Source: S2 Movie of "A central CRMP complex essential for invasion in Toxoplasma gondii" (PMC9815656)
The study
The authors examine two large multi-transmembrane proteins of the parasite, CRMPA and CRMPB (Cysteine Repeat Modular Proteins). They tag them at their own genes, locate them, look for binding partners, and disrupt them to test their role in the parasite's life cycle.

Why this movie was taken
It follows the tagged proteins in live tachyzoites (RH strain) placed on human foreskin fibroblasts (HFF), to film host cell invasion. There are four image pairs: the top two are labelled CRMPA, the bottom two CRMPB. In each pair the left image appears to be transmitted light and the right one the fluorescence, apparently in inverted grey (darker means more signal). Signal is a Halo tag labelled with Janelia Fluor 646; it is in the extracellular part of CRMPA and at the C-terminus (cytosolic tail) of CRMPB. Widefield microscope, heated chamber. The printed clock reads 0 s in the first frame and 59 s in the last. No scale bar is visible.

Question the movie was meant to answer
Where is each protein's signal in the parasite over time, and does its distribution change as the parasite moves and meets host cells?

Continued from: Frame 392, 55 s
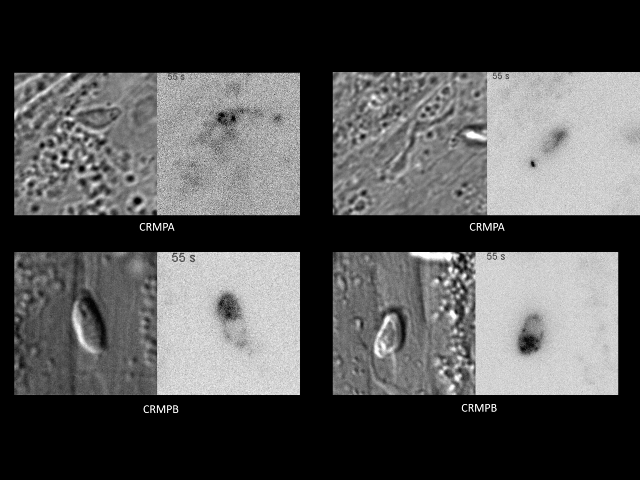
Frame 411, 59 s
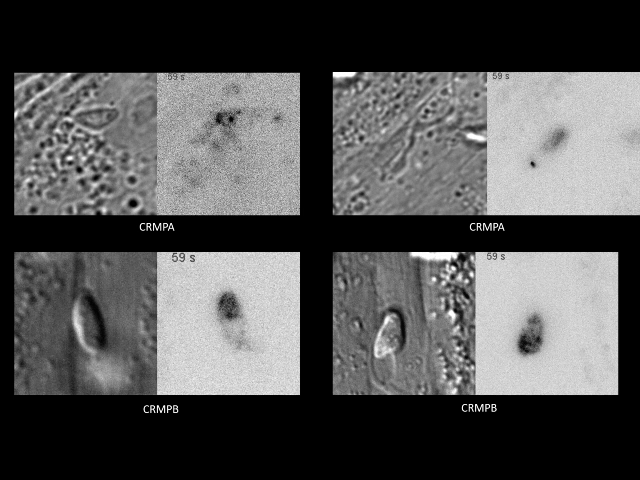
The parasites end the movie at rest, with no advance, new waist or withdrawal by 59 s, as expected of tachyzoites that have completed entry. Both CRMPA dots are still in place: one has lain clear behind its parasite's rear for about half a minute, the other at the trailing end of its label for about 40 s. That favours shed membrane-bound material or a deposit over freely released protein, although the dots' molecular form remains unknown. In the parasite beside the host granules, the front CRMPA pool stays split into two well-separated spots at 57 and 59 s, so the split is not noise.

CRMPB stays front-weighted and leaves no comparable detached dot. In the pear-shaped parasite, patches now reach further into the rear half, but its optical appearance also changes, so focus could explain this. The other keeps its faint, speckled rear label, so low-level peripheral CRMPB remains likely.

The diffuse glow beside that parasite's rear is probably an out-of-focus body above it, without matching label. A refractile body also crosses the edge of one CRMPA field at 57 s, so loose bodies were passing over these monolayers.

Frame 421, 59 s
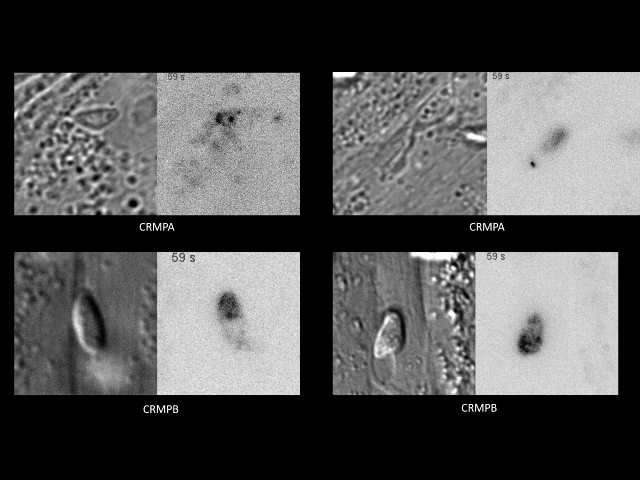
The parasites and both CRMP signals show no change, and the clock still reads 59 s, so this is the last exposure held on screen and adds no evidence that the tachyzoites are at rest or that the CRMPA dots persist.

In this exposure, the CRMPA parasite beside the host granules has two separate spots in its front pool, as it did at 55 and 57 s after shallower clefts earlier. Two real CRMPA pools at the front are therefore likely; widefield cannot say whether they are surface patches or internal compartments. The movie ends with CRMPA both at the front and in a dot apart from the body, near the entry site, in a place it reached by riding on the parasite's rear. CRMPB remains front-weighted with no detached dot. The different tag positions still limit that comparison.

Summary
Tachyzoites glide on an actin-myosin motor and, in other work, secrete apically to build a moving junction through which they pull themselves into the host. Three parasites show entry clearly. One CRMPA parasite had a faint front knob at 22 s, a neck at 24–28 s and was almost inside by 30 s. One CRMPB parasite showed a waist at 24 and 26 s and a smooth outline by 28 s; the second kinked at 24 s and lost its waist by 35 s. The constrictions kept their place on the host while the front lobes grew, as a host-anchored junction should. The other CRMPA parasite glided at 4–6 s and probably entered between about 11 and 17 s, without a resolved constriction. CRMPB passed through mostly in the front lobe. Most CRMPA also went in with the front, but a compact dot rode on the rear and stayed outside. From 37 to 59 s the parasites stayed nearly still. Vacuole sealing was not visible; focus changes and loose bodies passing overhead explain many small late changes.

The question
Partly answered. CRMPB is mainly in the front half, with weaker, speckled label behind; it shows a brief tip focus at 19 s, lost by 22 s, possibly through defocus. During entry (24–33 s) no CRMPB ring forms at the waist, and most label moves inside. CRMPA is also strongest toward the front, with a bright leading focus in one parasite at 4 s and in the other at 22 s. It also forms a rear dot: in one parasite the dot trails before entry (17–22 s), follows the rear to about 28 s, then stops and remains behind to 59 s; in the other it stays at the label's trailing end. CRMPA distribution therefore changes mainly by this rear material being left behind. Permanent apical residence, host-contact recruitment and molecular differences are unproven, because there are two parasites per protein, widefield blur and different tag positions.

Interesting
1. CRMPA carried on the rear before entry is left outside and stays for about half a minute (fairly sure for one parasite). It could be surface protein swept backward and shed, as MIC2 is (PMC2858701), a cleaved ectodomain or trailing membrane; it is not a tip pool left when entry starts. Tagging both ends of CRMPA, with a junction marker (RON) and a host-membrane dye, would distinguish these.

2. The CRMPB tip focus was lost by 22 s, just before that parasite's first kink at 24 s (low confidence alone; one parasite, possible defocus). In fixed parasites the apical dots of both proteins vanish when the moving junction forms (PMC9670195), which this order fits. Fast three-dimensional imaging with a rhoptry-discharge reporter, including parasites that touch but do not enter, would test whether loss precedes or follows secretion.

3. Much CRMPA and CRMPB stays in a clumped front pool after entry, and one CRMPA pool separates into two spots by 55 s (fairly sure of the pools, unsure of their identity). They could be vesicles, endosome-like or microneme protein held in reserve, or surface patches; the study's other movie also shows both proteins in patches inside replicating parasites. Surface-only versus permeant Halo ligands could test this for CRMPA; organelle markers with super-resolution imaging would suit both.

